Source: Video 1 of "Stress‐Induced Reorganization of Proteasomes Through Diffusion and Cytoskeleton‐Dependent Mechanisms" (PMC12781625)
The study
The authors tag proteasome subunits at their own genes with fluorescent proteins in human HEK293A cells, and image where proteasomes are and how they move at rest and under stress, including stress from alpha-synuclein aggregates.

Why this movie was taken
It is the main case in a set of injection experiments; other movies show control injections or drug-treated cells. A nanopipette delivers pre-formed alpha-synuclein aggregates (1.4 µM in the pipette) into the cytosol of a living cell, with a 10 s voltage pulse to expel them. Green is PSMD14-eGFP, a subunit of the 19S regulatory particle, so it reports regulatory particles, free or bound to the 20S core. The aggregates are not shown in a separate colour. Single panel, HILO (inclined light-sheet-like) fluorescence imaging. A white scale bar is present but its length is not stated; no clock is printed and the frame interval is not given. The injection point is not marked in the frames provided, and whether the injection itself falls within the movie is unsure.

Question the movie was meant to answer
Does the distribution of proteasomes in the cell change after aggregates are injected, and if so, how, where and when?

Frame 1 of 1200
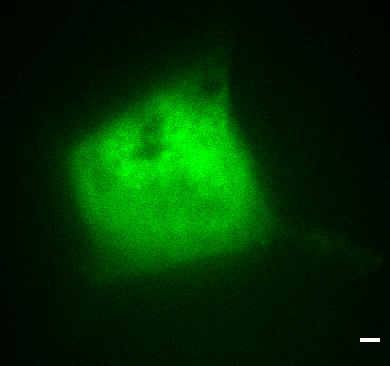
This HEK293A cell carries its proteasomes mostly dispersed, the arrangement expected of a pool that finds its substrates by diffusion. PSMD14 (Rpn11) is the deubiquitinase in the lid of the 19S particle: it cuts ubiquitin chains from captured proteins as the ATPase ring unfolds them and threads them into the 20S core. Because the tag is on the endogenous gene, the signal follows the cell's own regulatory particles, though it cannot separate free 19S from assembled 26S proteasomes.

PSMD14 fills the cell body and extends faintly into a thin process, with no sharp, compact focus. The pool is uneven: one half of the cell is richer and mottled, the other smoother and dimmer. Cell thickness and the inclined illumination could contribute to that difference. The irregular dark pockets in the richer half are probably organelles or vacuoles that exclude proteasomes, or nucleoli if that region is nucleus; no nuclear boundary is clear enough to decide.

The experiment asks whether alpha-synuclein aggregates in the cytosol make this mobile pool redistribute. Aggregates are hard for proteasomes to unfold and can impair them in other systems, so recruitment, sequestration or no change are all possible. Neither aggregates nor pipette is visible, so I treat this only as the starting state, not as proven pre-injection.

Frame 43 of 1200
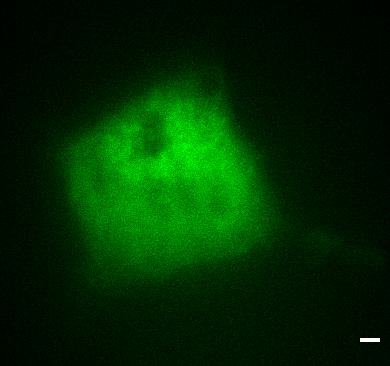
The proteasome pool remains dispersed while the cell makes an early, cell-wide adjustment. PSMD14 gathers into no persistent focus and the richer half stays richer, so there is no sign yet of recruitment to aggregates. Small concentrations beside the dark pocket flicker without growing.

The signal holds for about 15 frames, then falls by roughly 14% over the cell body, a little more in the smoother half than in the richest flank. Bleaching under constant light should begin at once and slow down, so this delayed drop points to something more. The cell's visible outline grows by about 7% and its edges soften over the same frames, so the cell is probably flattening or spreading slightly, or the illuminated layer is shifting within it. A pipette touching the cell or injecting into it could cause that, but nothing here shows it. Degradation of the reporter or sequestration into foci would not explain a fall in both halves.

The main pocket changes outline while staying in place, ending more compact. That fits shifting organelles or vesicles that exclude proteasomes better than a nucleolus, which usually holds its shape over short times. In the smoother half, a few rounded, dimmer patches become easier to see. They could be nucleoli, which would make this half perhaps the nucleus, or organelles coming into the illuminated layer.

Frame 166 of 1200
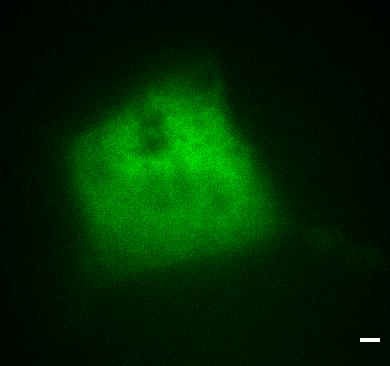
The proteasome pool stays dispersed, with no sign of growing recruitment to aggregates. PSMD14 keeps one mild local enrichment just beneath the dark pocket: it flickers from view to view but holds its place, about 11 to 14% above its surroundings, throughout. Because it neither grows nor tightens, it looks more like a stable niche of proteasome-rich cytoplasm, perhaps squeezed between the pocket's organelles and the presumed nucleus, than an aggregate that is trapping proteasomes.

The pocket stays in place but its interior changes: faint PSMD14 signal appears inside it, partly dividing it into two lobes. This supports a cluster of excluding organelles or vesicles with cytoplasm between them, rather than one solid body. In the smoother half, the dim patches remain in roughly the same places while the mottled half keeps rearranging. That modestly favours nucleoli inside a nucleus, though without a nuclear marker it remains a guess.

Both halves lose roughly another tenth of their signal, most of it before about frame 100, after which the fall becomes slow. That break suggests the early change in cell shape or focus has largely settled, leaving mainly bleaching. The margin opposite the thin process draws in by about a third of the scale bar, so the cell is probably also retracting a little there. Nothing here dates the injection.

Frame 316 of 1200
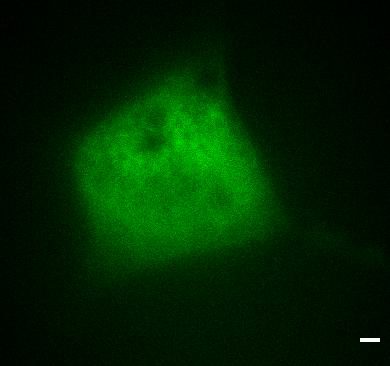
The proteasome pool stays largely dispersed, but the lasting niche beneath the dark pocket briefly concentrates more PSMD14. At its border with the smoother half it sharpens from about 13% above its surroundings to 18 to 20% around frames 270 to 295, then relaxes to about 14% by the current frame. A spot that keeps its place but loses its extra signal fits cytoplasm squeezed between excluding organelles and the presumed nucleus. A reversible proteasome cluster, perhaps near the centrosome, is also possible. Progressive trapping on an aggregate fits poorly, because the gain does not hold.

The pool also evens out across the cell. The mottled flank facing the thin process starts about 1.4 times as bright as the smoother region on the opposite side and ends about 1.25 times as bright. This levelling is gradual through the interval, so it does not itself explain the niche's late fading, and uniform bleaching would not produce it. A slow change in cell thickness or focus, or uneven illumination, could.

The pocket shows its two lobes more clearly and the mottling becomes finer. The clearest dim patch in the smoother half keeps its place, again favouring a nucleolus without proving it. No injection response can be identified yet.

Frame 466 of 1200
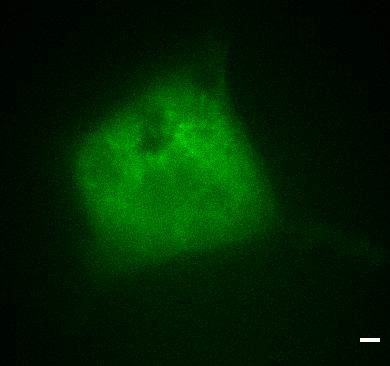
The proteasome pool remains dispersed, but its fine-scale pattern sharpens towards the end. On the flank of the pocket that faces the thin process, PSMD14 brightens in small patches that shift between views. By the current frame they form a tighter, irregular cluster, while the niche beneath the pocket stays only modestly enriched. Around frames 440 to 450, small points also flash on both flanks of the pocket and fade again. This could be early local clustering of proteasomes, but cytoplasm packed between moving organelles would look similar. Whether any point holds or grows will help separate these.

The pocket's two lobes partly rejoin as the signal between them weakens, again fitting a shifting group of organelles that exclude proteasomes. Brighter, mottled cytoplasm now outlines more of a smooth, dimmer central domain, probably the nucleus. If so, the nucleus fills less of the smoother half than I suggested. The putative nucleolus keeps its place and nearly all its contrast, so a large focus change is unlikely.

The dimming is uneven: the mottled flank facing the process loses about 11%, the smoother region on the opposite side only about 4%. Bleaching under even light would not do that; thinning of one side, uneven illumination or a slow shift of the pool could. Nothing ties the late change to injection.

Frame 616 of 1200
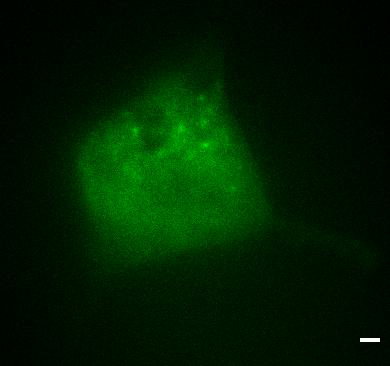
The cell now gathers part of its proteasome pool into several compact cytoplasmic foci, the first convincing change in its organization. PSMD14 sharpens first, from about frame 490, into a point beside the pocket, on the flank opposite last note's cluster. That cluster's diffuse patches then tighten into brighter foci, more appear toward the cell edge, and from about frame 540 a faint separate spot forms near the base of the thin process. The first focus dims and recovers at nearly the same place, while others change brightness, so they may exchange subunits or pass through the thin illuminated layer. The old niche beneath the pocket loses its enrichment as these foci arise elsewhere, so it was not their seed.

Separate, point-like foci make cytoplasm squeezed between organelles, which I favoured earlier, a weaker explanation. Proteasomes may be binding ubiquitinated material on or near aggregates, or condensing with ubiquitin chains and shuttle factors such as RAD23B, as they do in the nuclei of amino-acid-starved cells [PMC8633328]. A focus shift revealing existing clusters is less likely given their staggered appearance. The presumed nucleus stays smooth. About eight foci hold under 1% of the PSMD14 signal in this layer as excess over their surroundings, so only a small minority is recruited. Aggregates as the trigger remain plausible, but the injection time is unknown.

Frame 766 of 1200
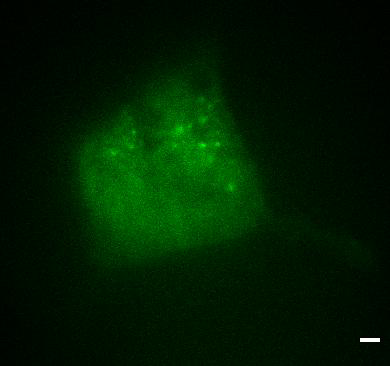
The cell now holds proteasomes in lasting cytoplasmic foci and adds new ones, so the redistribution is strengthening: about eight foci become about sixteen, and their share of the PSMD14 signal in this layer rises from about 0.8 to 1.3%. The two brightest foci, on the flank of the pocket that faces the thin process, stay close to where they were. Slow movement fits attachment to something large, such as an aggregate, organelle or cytoskeleton, or a sizeable condensate in crowded cytoplasm.

The foci mature separately. One of the bright pair roughly doubles to a peak near frame 720, then loosens by the current frame as small neighbours appear; this could be partial dispersal, splitting or movement out of the illuminated layer. Its partner gains quickly and then holds. The faint spot near the base of the thin process strengthens steadily through the interval, and new foci arise on both sides of the pocket. The cell is not gathering them into one aggresome-like body; many small sites suggest scattered substrate or local nucleation.

The presumed nucleus forms no clear foci. The dispersed pool remains dominant and dims by about a tenth, mainly through bleaching, because the foci hold too little excess to account for it. Aggregates remain a plausible, unproven trigger.

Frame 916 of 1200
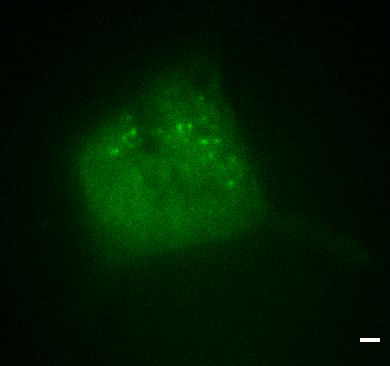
The cell is now strengthening its proteasome foci more than multiplying them. On the pocket's flank away from the thin process, PSMD14 builds up gradually around the long-standing focus there, until weak spots become a short chain of distinct foci. On the flank facing the process and near the process's base, established foci persist with modest flicker, while a few small new ones arise along the margin between them. The bright focus I described as loosening tightens again beside a strengthening neighbour, so lasting dispersal now looks unlikely.

The foci's share of the signal in this layer rises from about 1.3 to 1.6% and some brighten outright while the dispersed pool dims, so bleaching alone cannot explain the pattern; continued net binding of regulatory particles probably can. Close neighbours stay separate without merging. That fits anchored sites, such as scattered aggregate fragments or organelle-bound substrate, somewhat better than freely coalescing droplets, although crowded cytoplasm could keep droplets apart.

The dispersed pool also tips over: its mottled part facing the process, once the richest, becomes slightly dimmer between foci than the smoother region on the opposite side. The foci hold too little to explain that loss; thinning, uneven bleaching or focus are likelier. The presumed nucleus still forms no clear foci. Without an aggregate marker, what holds the proteasomes remains unproven.

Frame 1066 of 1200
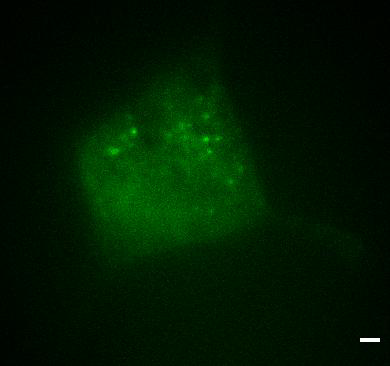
The cell now changes which foci hold its clustered proteasomes more than how much they hold: their share of the PSMD14 signal in this layer stays near 1.6%. On the flank facing the thin process, one of the original bright pair loses more than half its excess signal and ends as a weak, diffuse patch, and its small neighbour fades with it. I was too quick to rule out lasting dispersal there. The partner stays compact and gains about 40%, becoming the brightest focus in the cell.

On the pocket's other flank, the two end foci of the chain dip and recover, the middle one holds, and the innermost link fades. Some sites may be losing subunits to others, as in condensate coarsening, or slipping out of the illuminated layer; no fusion is visible, and nothing follows subunits from one focus to another. Neighbours weakening and strengthening independently argues against bleaching or a uniform focus shift as the whole cause, and suggests reversible binding or sites of differing stability.

In the smoother half, beyond the established foci, a faint spot strengthens gradually and is clear from about frame 980, with a still weaker one beside it. Recruitment may be reaching new territory, either in the nucleus or in cytoplasm overlapping it. Most PSMD14 stays dispersed.

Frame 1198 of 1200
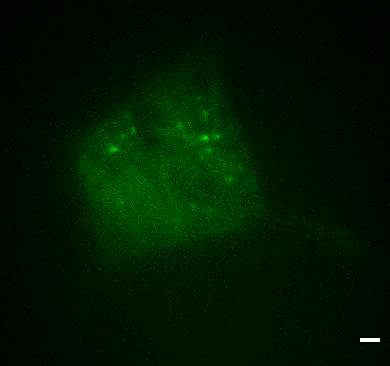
The cell holds its redistributed proteasomes in an almost settled pattern: the main foci keep their positions while their PSMD14 content changes separately. On the flank facing the thin process, the brightest focus holds while its smaller neighbour gains about 60% without fusing with it, and the focus near the base of the process persists. On the other flank, the pocket-side end of the chain loses about a third of its signal while the middle and outer foci gain slightly. Their gain is smaller than its loss, so transfer between them is possible but not shown; local release or drift out of the illuminated layer would also fit. Stable positions with variable content fit exchange at anchored sites, probably substrate or aggregate fragments.

In the smoother half, the two faint spots persist in place through most of the interval, so recruitment there is weak but lasting, though nuclear or overlying cytoplasmic location remains unresolved.

Overall, a small minority of a dispersed pool, about 2% of the signal in this layer, moved into some twenty mainly cytoplasmic foci, clearly by frame 616, and stayed there as the dispersed signal dimmed. Aggregates could be the trigger, but without their label or the injection time, this movie alone cannot prove it.

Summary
PSMD14 sits in the lid of the 19S particle, where it removes ubiquitin chains as substrates are unfolded and threaded into the 20S core. At the start, this HEK293A cell keeps its proteasomes dispersed, as expected of a pool that finds substrates by diffusion (frames 1 to 316). An early drop in signal, about a fifth between frames 15 and 100, comes with slight spreading of the outline and probably reflects cell shape or focus as well as bleaching. One mild enrichment persists beneath the dark pocket, probably a group of excluding organelles; it sharpens near frame 285 without holding its gain and is gone by about frame 510. Patches tighten on one flank of the pocket near frame 466, a first lasting point appears on the other from about frame 490, and by frame 616 about eight compact foci stand out in the mottled cytoplasm and near the base of the thin process. They number about sixteen by frame 766 and about eighteen to twenty from frame 916. To frame 1198 the main foci persist while their PSMD14 content rises and falls separately. They do not gather into one large body. Most PSMD14 stays dispersed: the foci hold only about 2% of the signal in this layer as excess. The pool's overall loss of about two thirds is therefore mainly bleaching, not recruitment. Binding to ubiquitinated material or aggregates, or condensation, could hold the foci.

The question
Partly answered. The distribution clearly changes: a small minority of a dispersed pool (frames 1 and 166) forms many small foci, probably cytoplasmic, around the pocket and near the base of the process. The change begins at about frames 490 to 540, grows quickly to about 916 and lasts to 1198. Foci that brighten while the dispersed pool dims argue against bleaching alone, and their staggered appearance argues against a single focus shift. Three other movies from the same paper (Supplementary Videos 2 to 4) lose about half to two thirds of their signal without forming comparable foci, so long imaging is not enough; I could not establish how those cells were treated. The movie does not show when or where injection happened, whether aggregates lie in the foci, or whether injection itself is the cause. The identity of the controls, an aggregate label and a known frame interval are needed for that.

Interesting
1. The dispersed pool reverses its gradient. Between foci, the mottled cytoplasm facing the process is about 1.4 times as bright as the smoother region on the opposite side at frame 166, equal near frame 800 and about 0.9 times at the end. The smoother part nearer the process stays dimmer, so this is not a swap of whole halves. Foci hold too little to explain it; thinning, nuclear import, uneven bleaching or focus could. The reversal is fairly sure, its cause is not. Test: volume imaging with nuclear and inert cytosolic markers.

2. Neighbouring foci move together. Those nearest the margin on the process's side, including the one at its base, shift about 0.4 scale bars in the same direction between frames 616 and 1198, away from the margin that bears the process, while foci beside the pocket move much less. A dark patch among them moves the same way, so this part of the cell is probably deforming as a whole and carrying foci anchored in it. Moderate confidence. Test: track foci with microtubule, vimentin and ER markers, and depolymerize microtubules.

3. Two faint spots grow in the smoother half, clear from about frame 980 and lasting to 1198. They could be nuclear foci, as starved cells form [PMC8633328], suggesting a wider stress response, or overlying cytoplasm. That they are real is fairly sure, their location is not. Test: nuclear-envelope marker, 20S co-label and ubiquitin staining.

